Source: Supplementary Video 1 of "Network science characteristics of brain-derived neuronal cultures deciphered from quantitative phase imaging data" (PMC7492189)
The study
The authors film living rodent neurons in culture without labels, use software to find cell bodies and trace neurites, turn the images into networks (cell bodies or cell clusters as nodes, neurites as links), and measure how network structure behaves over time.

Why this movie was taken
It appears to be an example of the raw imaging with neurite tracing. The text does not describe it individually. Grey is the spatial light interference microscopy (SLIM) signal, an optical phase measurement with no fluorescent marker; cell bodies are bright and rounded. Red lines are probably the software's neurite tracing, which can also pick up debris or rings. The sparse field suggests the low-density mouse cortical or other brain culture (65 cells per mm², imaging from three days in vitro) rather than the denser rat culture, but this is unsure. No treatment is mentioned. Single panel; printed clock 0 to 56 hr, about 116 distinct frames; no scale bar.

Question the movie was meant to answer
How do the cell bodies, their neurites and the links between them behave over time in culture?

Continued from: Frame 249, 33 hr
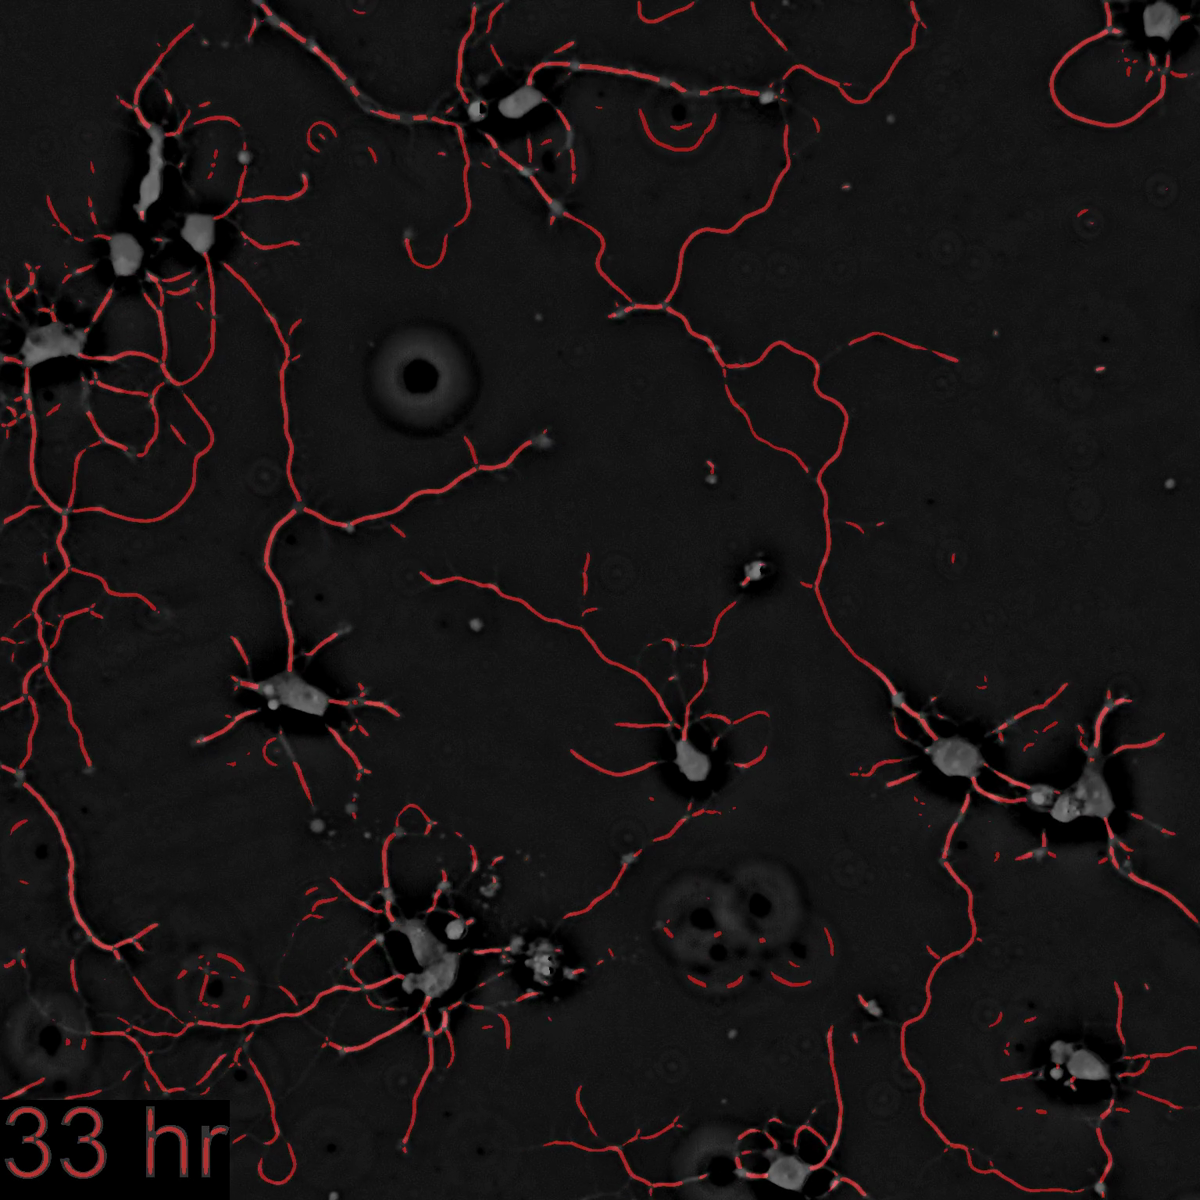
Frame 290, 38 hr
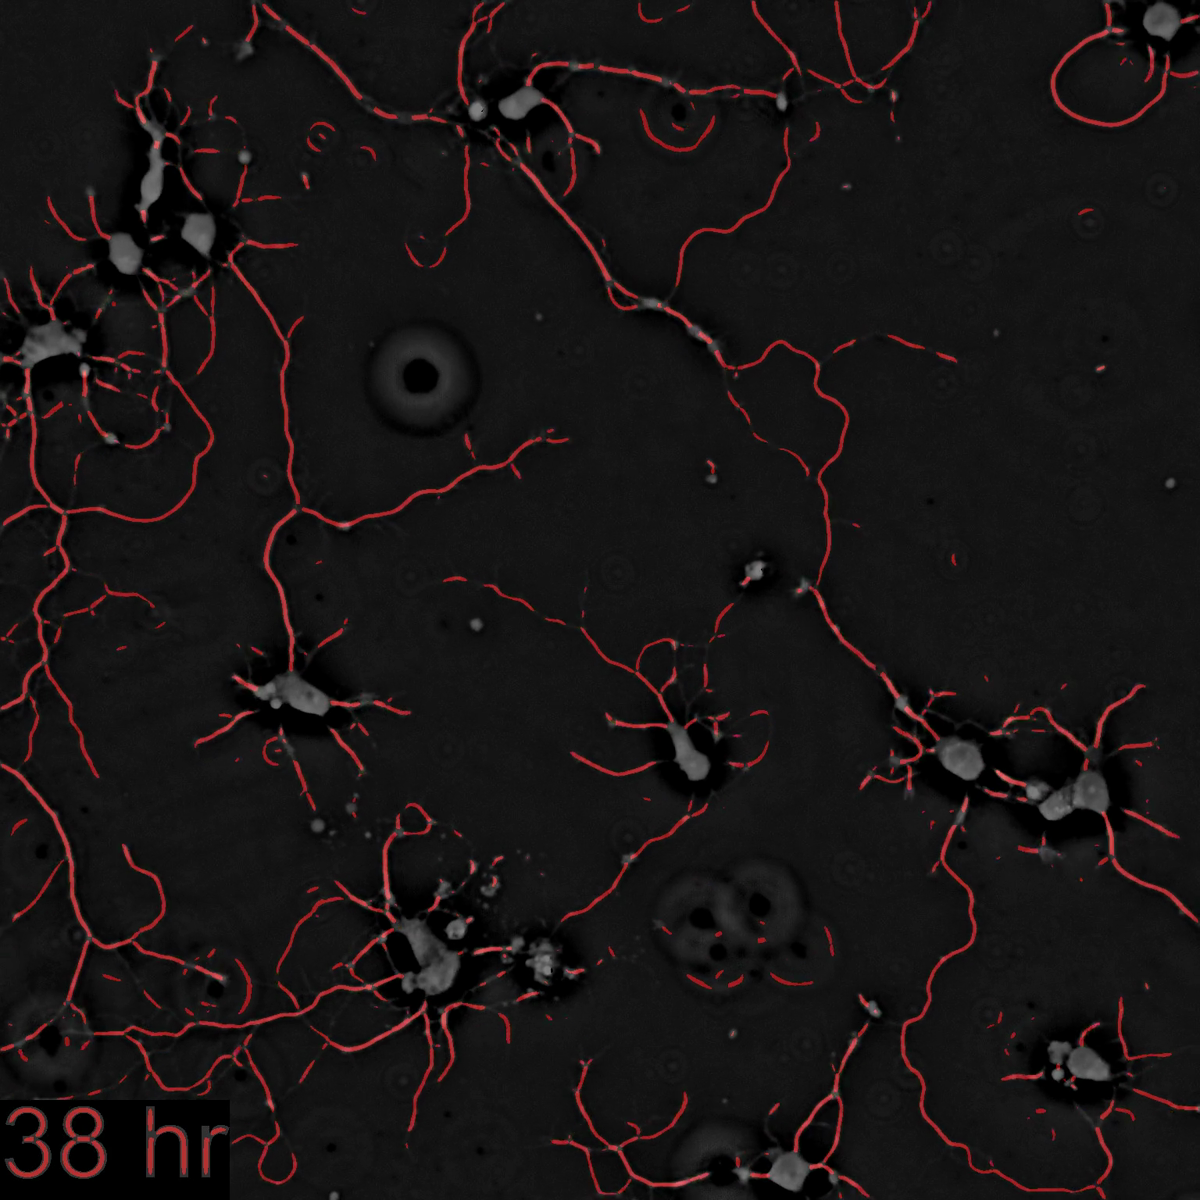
The neurons now mostly thicken and branch along routes they already have, while few new routes are laid across open substrate. The trunk's growth cone splits: one arm follows another thin strand down to the lower survivor's long neurite by about 35 hours, another curls back into empty space by 36, and a third appears by 38. Microtubules probably stabilise the arms that adhere best.

The top neuron's fan-shaped growth cone does the same on the long axon. It advances one to two soma diameters per hour along the axon's distal stretch, toward the axon's own soma and so against its direction of growth. It leaves a thick shaft that cuts across the axon's kinks, and the axon's old thin course remains visible beside it. Two processes lying side by side support track-following over a wave inside one neurite. From about 36 hours another cone leaves a lasting swelling at the base of the long axon and reaches the axon's first bend by 38; as it runs outward, a wave or a second neurite both remain possible.

The bottom neuron reconnects to the small body by about 37–38 hours, but the body's identity and onward link are uncertain. The isolated neuron's soma stretches toward its main neurite, whose distal part fades. A granular mass at the lower left around 37 hours is gone by 38, so it is probably drifting debris.

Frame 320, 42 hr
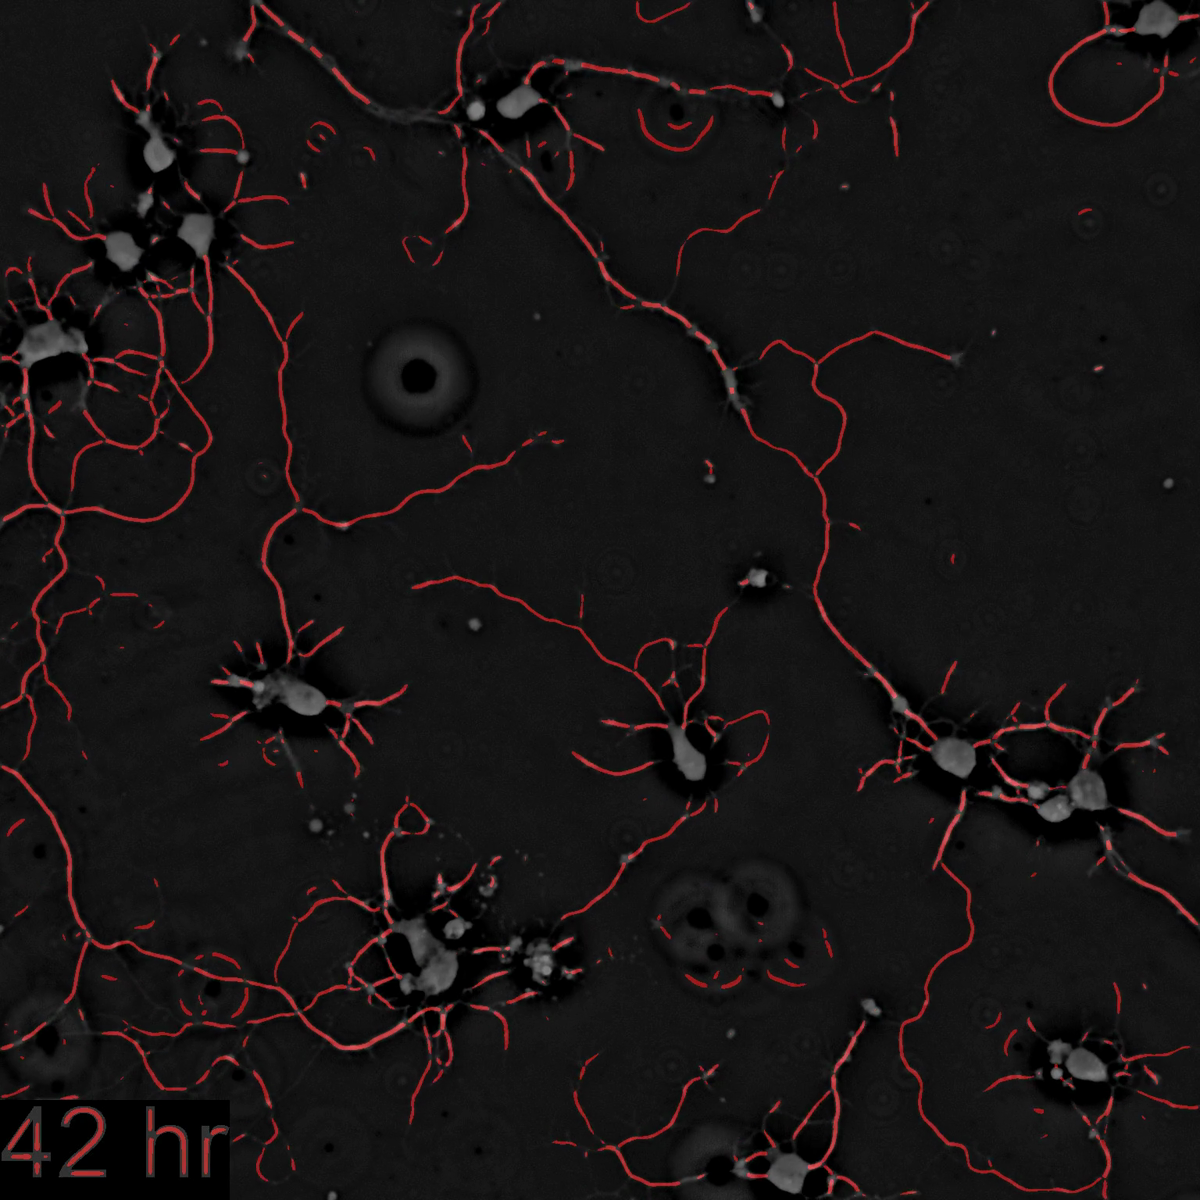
The network is now selecting among its branches. The trunk's branch that curled into empty space is largely gone by 42 hours, while its rival crosses the lower survivor's long neurite and follows another of the survivor's neurites close to its soma by about 40. This fits adhesion stabilising a branch and unanchored ones being withdrawn.

The top neuron's growth cone continues along the long axon, passes onto the thinner strand of the axon's loop by about 40 hours, then pulls back slightly and stalls, leaving a thick shaft behind it. The top neuron's curved branch loses its traced junction with the axon. The bottom neuron's neurite reaches past the small body and touches the curved process of the lower-right neuron at about 40 hours, but that contact is gone by 41. Other swellings occupy the top neuron's leftward neurite near its soma and the right-hand cell's outgoing process; within a cell's own neurite, outward waves are possible too.

In the upper group, the elongated soma shortens around 40–41 hours into its far end, leaving a small fragment near its neighbours. Probably this is actomyosin-driven contraction after adhesion fails, the reverse of clustering. The isolated neuron's fading neurite recovers and advances slightly, so it was not lost.

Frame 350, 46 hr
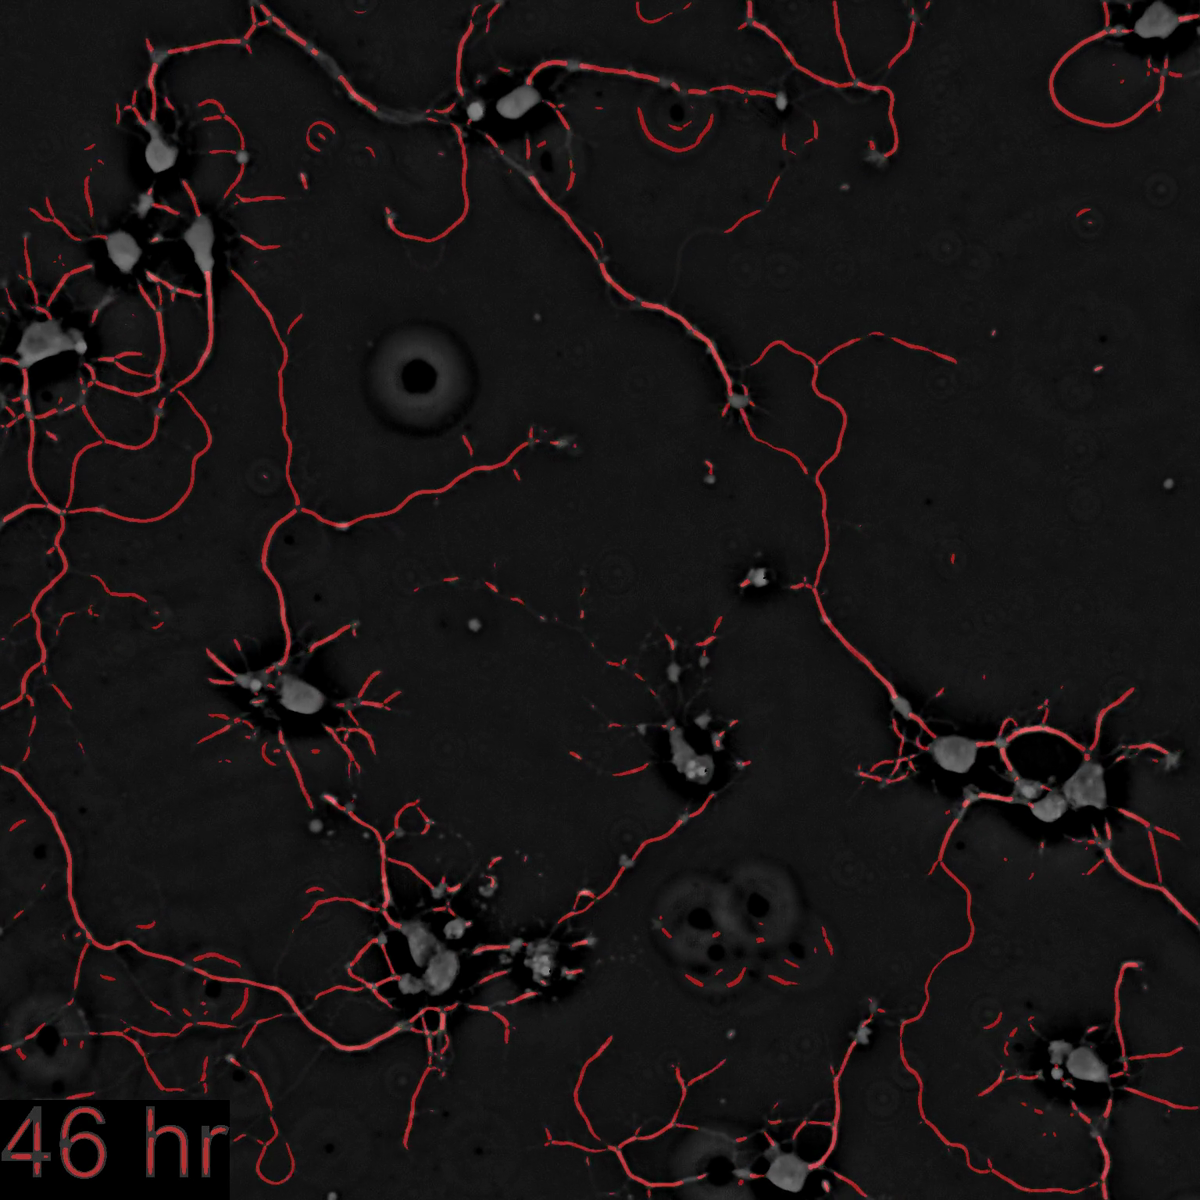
The isolated central neuron is now degenerating, so the recovery of its fading neurite was temporary. At about 44 hours some of its shorter neurites thin while its long neurite is still continuous and its soma smooth; by 45 the long neurite has fragmented and the soma has turned granular together, and the remaining neurites bead by 46. Neurites may begin to fail first, but half-hourly sampling cannot separate the later steps. Energy failure and calcium-activated proteases may be dismantling the cytoskeleton, but apoptosis is unproven. The thick neurite reaching it from the lower cluster stays intact and even sprouts a side branch, so it probably belongs to a surviving cell, which now loses its partner.

Elsewhere wiring grows. By about 45 hours the upper group's uppermost neuron bridges to the top neuron's leftward neurite, and by 46 the lower cluster and the branched neuron send neurites that nearly meet. The top neuron's growth cone compacts on the long axon without net advance, while the axon's side branch loses its spread cone. In the upper group, one soma stretches into its descending neurite, perhaps beginning translocation.

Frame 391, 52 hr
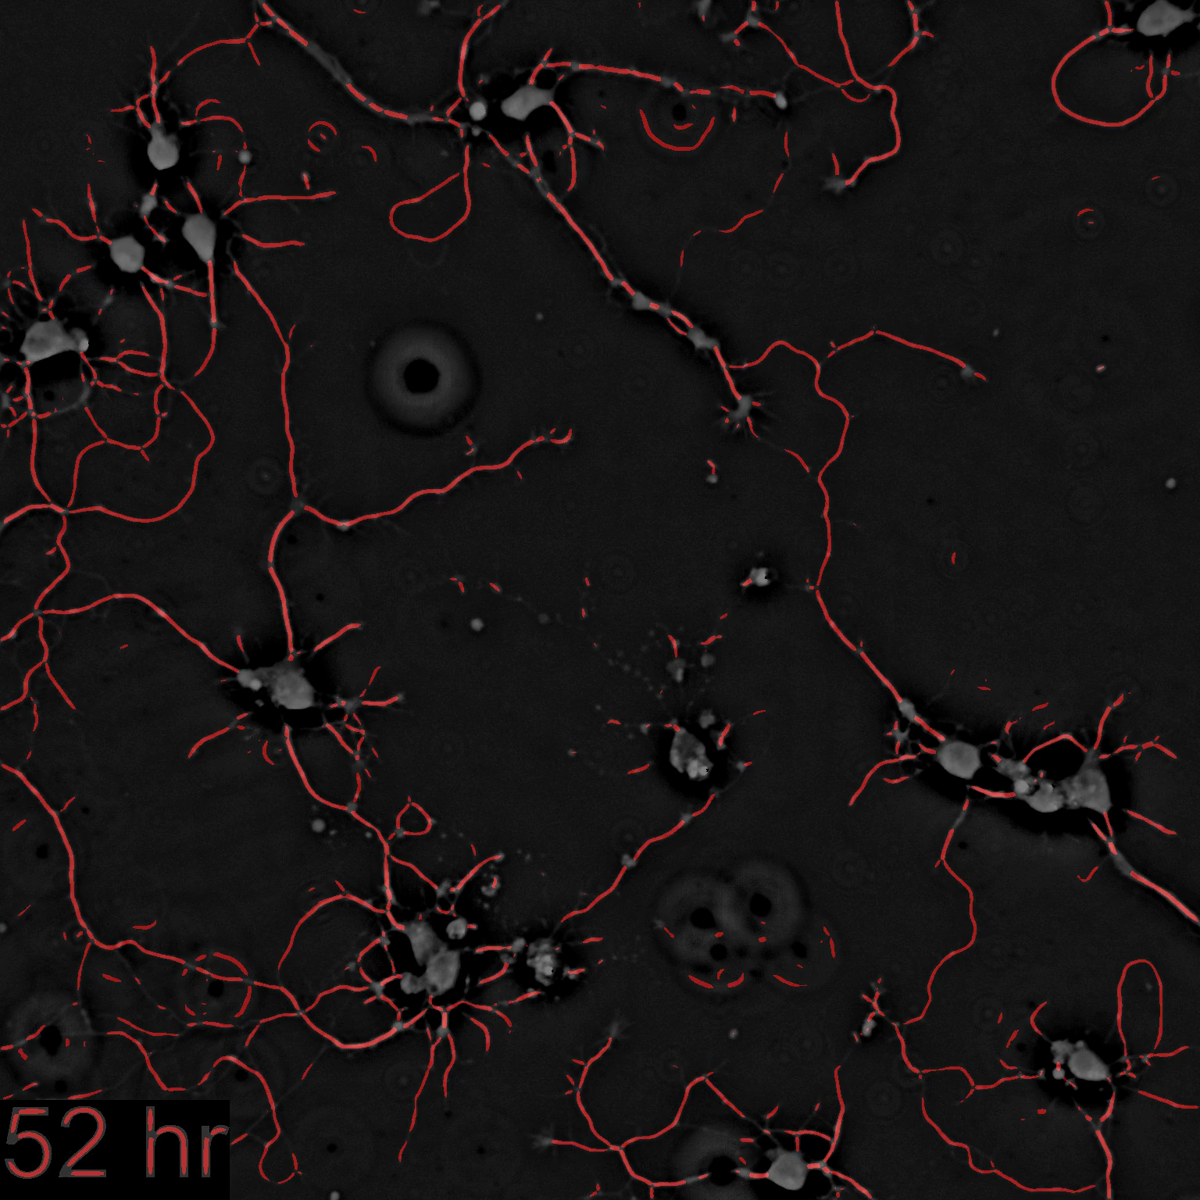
The branched neuron becomes a local hub as two of its short neurites reach other cells. Its lower neurite joins the lower cluster's by about 47 hours. Another stays short until about 49 hours, then covers about seven soma diameters in roughly an hour, appearing to follow a thin side branch of the descending trunk for the last stretch, and passes over the trunk by about 50–51. Such switching fits microtubules invading a stalled growth cone, although they are unseen. The lower-right neuron extends a process by about 48 hours onto what appears to be its own curved neurite, and its upward neurite turns back toward its own soma; both add length but no partner.

In the right-hand group, the arched neurite kinks from 47–48 hours and is reduced to a shallow arch by 52, while cell material gathers beneath it, probably through contraction and adhesion.

From about 50 hours two swellings leave the top neuron and travel down the shaft behind its stalled growth cone, faster than that cone had moved. Following growth cones or outward waves both fit. The upper-group soma has become compact again, sending a swelling outward, so translocation was unlikely. The dead neuron's fragments fade while the thick neurite reaching it persists, supporting a surviving owner.

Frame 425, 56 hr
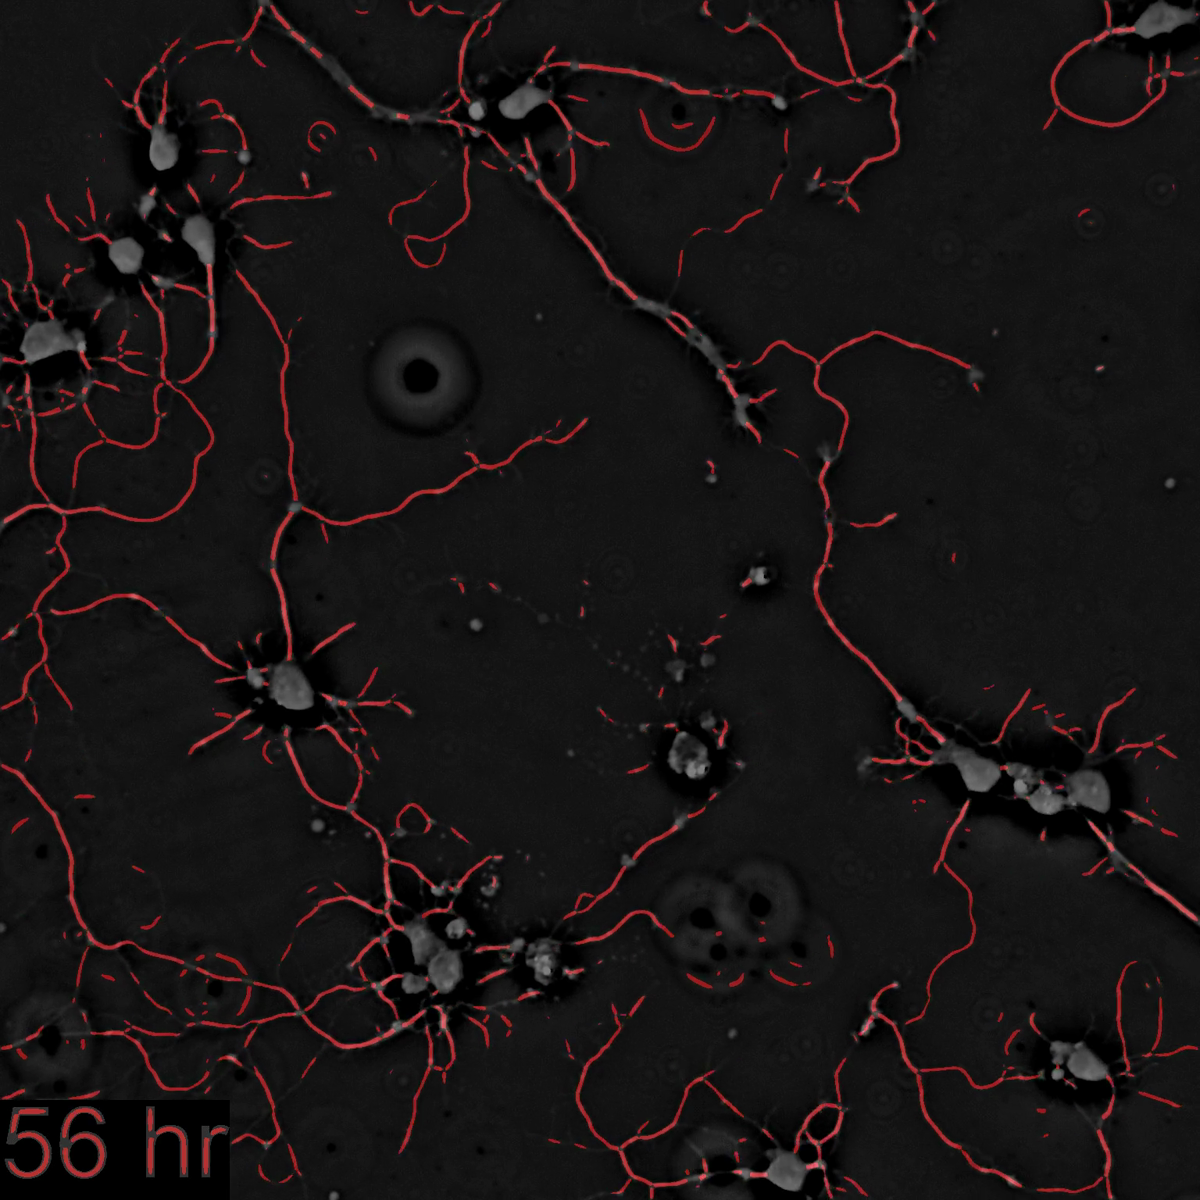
Growth-cone-like swellings now travel along more neurites, and not always outward from the host soma. On the long axon, one leaves the proximal shaft at about 53 hours, lingers at the bend by 54–55 and is a spread cone far out on the axon by 56, averaging about three soma diameters per hour with a thicker shaft behind. A side branch further along the axon extends by 54–55, before the swelling gets there, so delivery by it cannot be the cause. Another swelling enters the curved process from the small-body side and by 56 has moved inward, toward the lower-right neuron's soma. An outward wave of that neuron would run the other way, so another cell's growth cone following the process is more likely. The bottom neuron's own link to the small body stays thin and broken, so the source is unsure. The top neuron's swellings close up, and its leading cone advances slightly along the long axon at about 55 hours, then pulls back.

A lower-cluster neurite crosses open substrate at about 54 hours, then stalls or is hidden at the out-of-focus body.

In the right-hand group, the axon-bearing soma stretches and shifts toward its neighbours after about 54 hours, probably under tension. Over 56 hours, neurites remodel continuously while clustering stays local; two neurons visibly degenerated.

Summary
Neurons rewire mainly by growing, branching and withdrawing neurites from nearly stationary cell bodies. In cultured neurons generally, actin-driven growth cones explore, microtubules consolidate shafts, and adhesion helps select which branches persist.

At 0 hr, links are local. During the first hour, one right-hand soma moves along its process; a second soma emerging from its neighbour meets it by about 12 hr. A lower-cluster neuron degenerates between about 8.5 and 13 hr, and nearby processes withdraw or break up. From 15 to 33 hr, growth cones cross open substrate and build long links, including one from the long axon to the top neuron. From about 30 hr, growth cones run along neurites that earlier contacts had laid down, including other cells' neurites, leaving thicker shafts, while some unanchored branches disappear. The isolated central neuron's long neurite has fragmented and its soma is granular by 45 hr. From 46 to 52 hr, the branched neuron becomes a local hub. By 56 hr, the right-hand somata are compacted together, probably by adhesion and neurite tension.

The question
The movie answers it partly. Neurites and links change continuously, whereas most cell bodies stay put and clustering remains local. Comparing 0 with 20 and 33 hr shows long-range link formation; 46 hr shows a neuron dropping out; 56 hr shows the branched neuron's new links and the tighter right-hand group. Links are not simply added: the trunk's curled branch is withdrawn by 42 hr, and the bottom neuron's contact through the small body forms and fails more than once.

The movie cannot establish synapses, signalling or network-wide trends. It shows one small field, cells extend beyond its edges, and the tracing misses thin neurites and marks rings or debris.

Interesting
Two growth-cone-like swellings travel along another cell's neurite, toward that cell: the trunk's along the lower survivor's climbing branch (29–33 hr) and the top neuron's along the long axon (33–40 hr). Each neurite was seen growing the opposite way first. They move about one and a half to three soma diameters per hour, slow for the actin waves reported in hippocampal neurons (2–3 μm/min; PMC5741660), so first contacts seem to serve as tracks for return growth. I am fairly confident for these two; swellings inside a cell's own neurite could still be waves. Two-colour sparse membrane labelling with an actin reporter would decide, and blocking neurite adhesion molecules would test the track.

The central neuron's long neurite fragments and its soma turns granular within the same half hour, yet a thick neurite reaching it persists to 56 hr. This suggests death of one cell beside a surviving partner. I am confident of the persistence, moderately of the ownership, and cannot say whether neurites or soma fail first. Faster imaging with single-cell labelling, caspase and calcium reporters, and caspase or SARM1 inhibition could test this.

The branched neuron and lower cluster lose their connection by about 10–14 hr, then reconnect through nearly the same gap by about 47 hr, beside persistent remnants. Leftover adhesive material may guide regrowth, but chance is plausible. Laser-cutting links and clearing or patterning residues would test this.

